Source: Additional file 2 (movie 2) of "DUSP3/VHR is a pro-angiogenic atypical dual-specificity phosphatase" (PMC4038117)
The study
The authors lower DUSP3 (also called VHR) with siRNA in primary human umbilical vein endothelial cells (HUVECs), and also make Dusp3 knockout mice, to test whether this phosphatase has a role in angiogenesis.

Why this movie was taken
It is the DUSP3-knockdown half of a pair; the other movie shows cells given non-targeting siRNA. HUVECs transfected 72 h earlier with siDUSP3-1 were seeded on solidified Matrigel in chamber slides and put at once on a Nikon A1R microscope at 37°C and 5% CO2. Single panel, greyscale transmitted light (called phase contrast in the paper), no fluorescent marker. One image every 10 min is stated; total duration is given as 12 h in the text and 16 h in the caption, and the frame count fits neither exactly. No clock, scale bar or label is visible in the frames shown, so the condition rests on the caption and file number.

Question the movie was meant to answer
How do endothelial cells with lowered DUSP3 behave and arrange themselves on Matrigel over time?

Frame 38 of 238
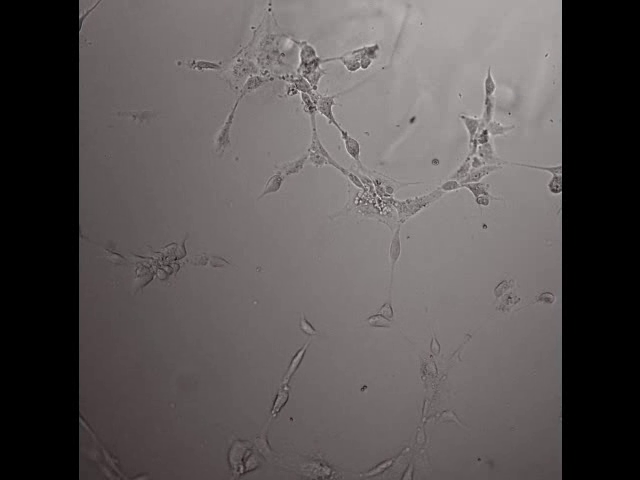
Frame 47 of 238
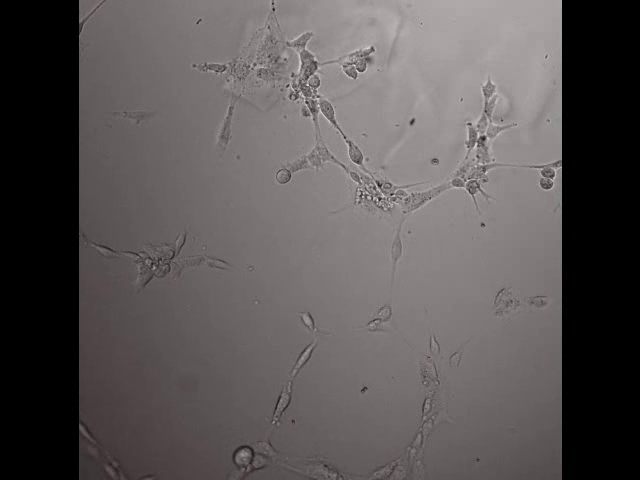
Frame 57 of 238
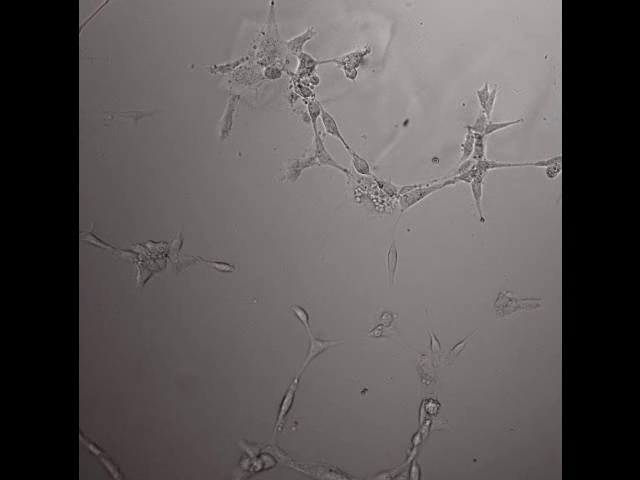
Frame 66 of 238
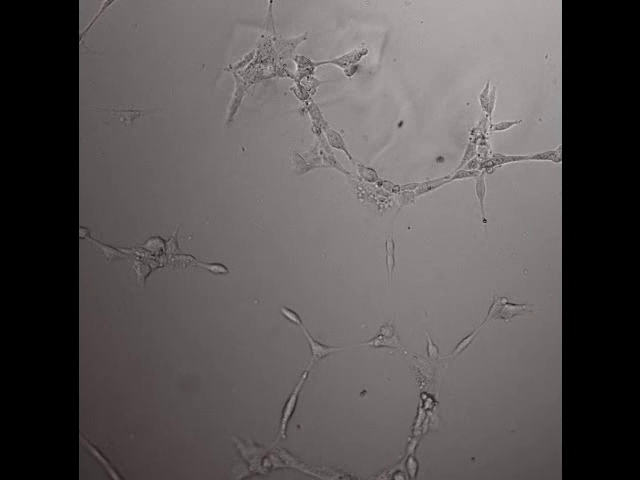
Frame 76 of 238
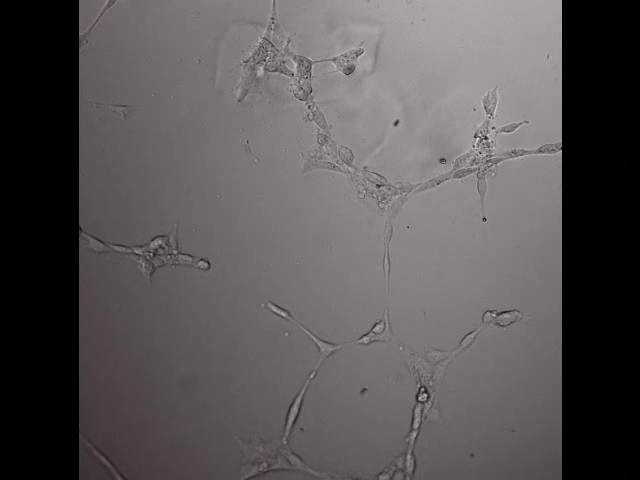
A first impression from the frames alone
Faint faceted outline around the upper cluster, later rounded, with similar edges beside the Y junction. Seen: a low-contrast boundary with straight facets and corners surrounds the upper cluster from about frame 47, becomes more circular by about frame 89 and is still traceable late. It extends beyond the visible cells on the stalked-clump side and persists after the flattened group draws in. Another faint edge lies beside the upper bridge around frames 102-129, and an arc appears there later. The notes never describe these. Inference: they could mark a step, crease or detached patch of gel where pull is strongest. A residual matrix footprint or a very thin lamella could look the same.

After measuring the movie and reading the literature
A moving outline in gel around one clump
In one movie, a faint many-sided outline around one clump of vessel-lining cells shifts for hours; on its trailing side the material inside moves with it while the material outside stays put, most likely a boundary in the gel, which was already wrinkled there from the start.

What is missing comes first. Nothing in this file gives height, marks the gel or marks membranes, so whether the boundary is a tear, fold, peel front or very thin cell sheet is untested. All claims concern one outline around one clump in one movie.

Endothelial cells pull Matrigel together as they form a network. The faint faceted outline the first reader saw around the upper clump is real. After background subtraction it is a polygon about 158 px wide, roughly 200 um, complete by frames 47-63, later rounded, and visible to the end. The file holds 96 distinct images, 16 h at ten minutes.

It is not a fixed optical mark. From distinct image 50 to 95 its left side shifts 48 px and its right side about 36 px, the way the clump's thread moves. The left side passes a direct test: texture inside moved with the edge in 103 of 126 window comparisons, texture outside in only 21 of 108, with the windows kept off the edge. So there is a real change in motion across the left border.

Several results count against a rigid detached patch. On the right, inner texture followed the edge in only 39 of 91 comparisons, so that border shifts past the material inside it. A speck outside the outline was dragged 35 px toward the clump earlier, so the surrounding material was not simply stuck. A comparison of movement jumps between neighbouring tiles did not separate this movie from the control. The Y-junction arc opens at frames 88-106 and then hardly moves, so it does not follow its node.

The best reading remains a boundary in locally uneven gel, shifted by the pull of the clump (about 65%). That it is gel, and that cells cause the motion, is inference. The corner was wrinkled from the first frame and the right facet grew from a wrinkle, so an uneven preparation is probably part of it. A fold or mound in attached gel is the main rival; a thin lamella is less likely, given straight sides and persistence after the flat cell draws in.

No such outline appears in the one control movie, but that gel was not wrinkled, so DUSP3 cannot be blamed.

The passages read in the source paper do not mention it; Figs 1 and 2, the figures of this assay, do not resolve it. The nearest paper opened, PMC6834294, already has cells moving and tearing Matrigel, and PMC6327038 shows matrix gathered under networks. What is left is one sharp, moving border around a node: a modest new case, and a caution that some apparent cell movement in this assay may be gel movement.

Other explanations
1. Crease or thickness step in intact, attached gel, the mound of matrix gathered under a node: about 23%. For: starting wrinkles, gentle right-side decline, right edge not a material line, dragged outside speck. Against: sharp change on the left.
2. Very thin lamella or membrane: about 8%. For: early left edge surrounds a flat spread cell and moves outward u22-35; left-side co-motion would also fit. Against: straight facets, reach beyond the stalked clump, persistence after that cell draws in. Untested without a dye.
3. Residual matrix footprint fixed to the substrate: under 2%; left edge slid 48 px.
4. Fixed optical, illumination or compression pattern: under 2% for the upper outline, which moves. Not excluded by motion for the nearly fixed Y arc, but that appeared suddenly at f88-106 and curves with the junction.
5. DUSP3-specific effect: untestable, 1 field per condition and wrinkled gel in only one.

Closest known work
Nearest: PMC6834294 (opened, passages): contractile cells, including endothelial, move Matrigel with them; cell-Matrigel composite modelled as creeping and breaking, leaving polygonal cell-free holes. Same: traction and mechanical failure of the gel. Differs: its discontinuities are hole edges, not a closed faceted border around a node.
PMC6327038 (opened, passages): bead-tracked Matrigel is gathered permanently beneath endothelial networks. Same: gel drawn under cells. Differs: no sharp moving border in passages read.
PMC4263020 (opened, passages): thin-layer tube assay; no gel peeling in passages read.
PMC6027966 and PMC9915997 (abstracts only): colonies deform hydrogels; stromal tension wrinkles basement membrane.
Left as new: only the sight of a sharp, faceted, moving border around one node. Ten searches returned no match, which does not prove absence.

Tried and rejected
Fixed mark: rejected for the upper outline. Jumps between frames as biology: rejected, held duplicates. Patch moving rigidly as a whole: dropped, right interior 39 of 91. All outlines follow their nodes: rejected, Y arc nearly fixed. Comparison of movement jumps between neighbouring tiles did not separate movies: 15 of 1442 pairs at 4 px or more in main vs 7 of 1121 in control at u52-90, and 41 of 670 vs 21 of 457 at u22-45, many at cells and frame borders, so uninformative. Speck tracking: 31 long tracks, several on the edge itself, not used alone. Lab-frame tiles mix inside and outside as the edge passes; redone co-moving. DUSP3-contractility search: no relevant hit.

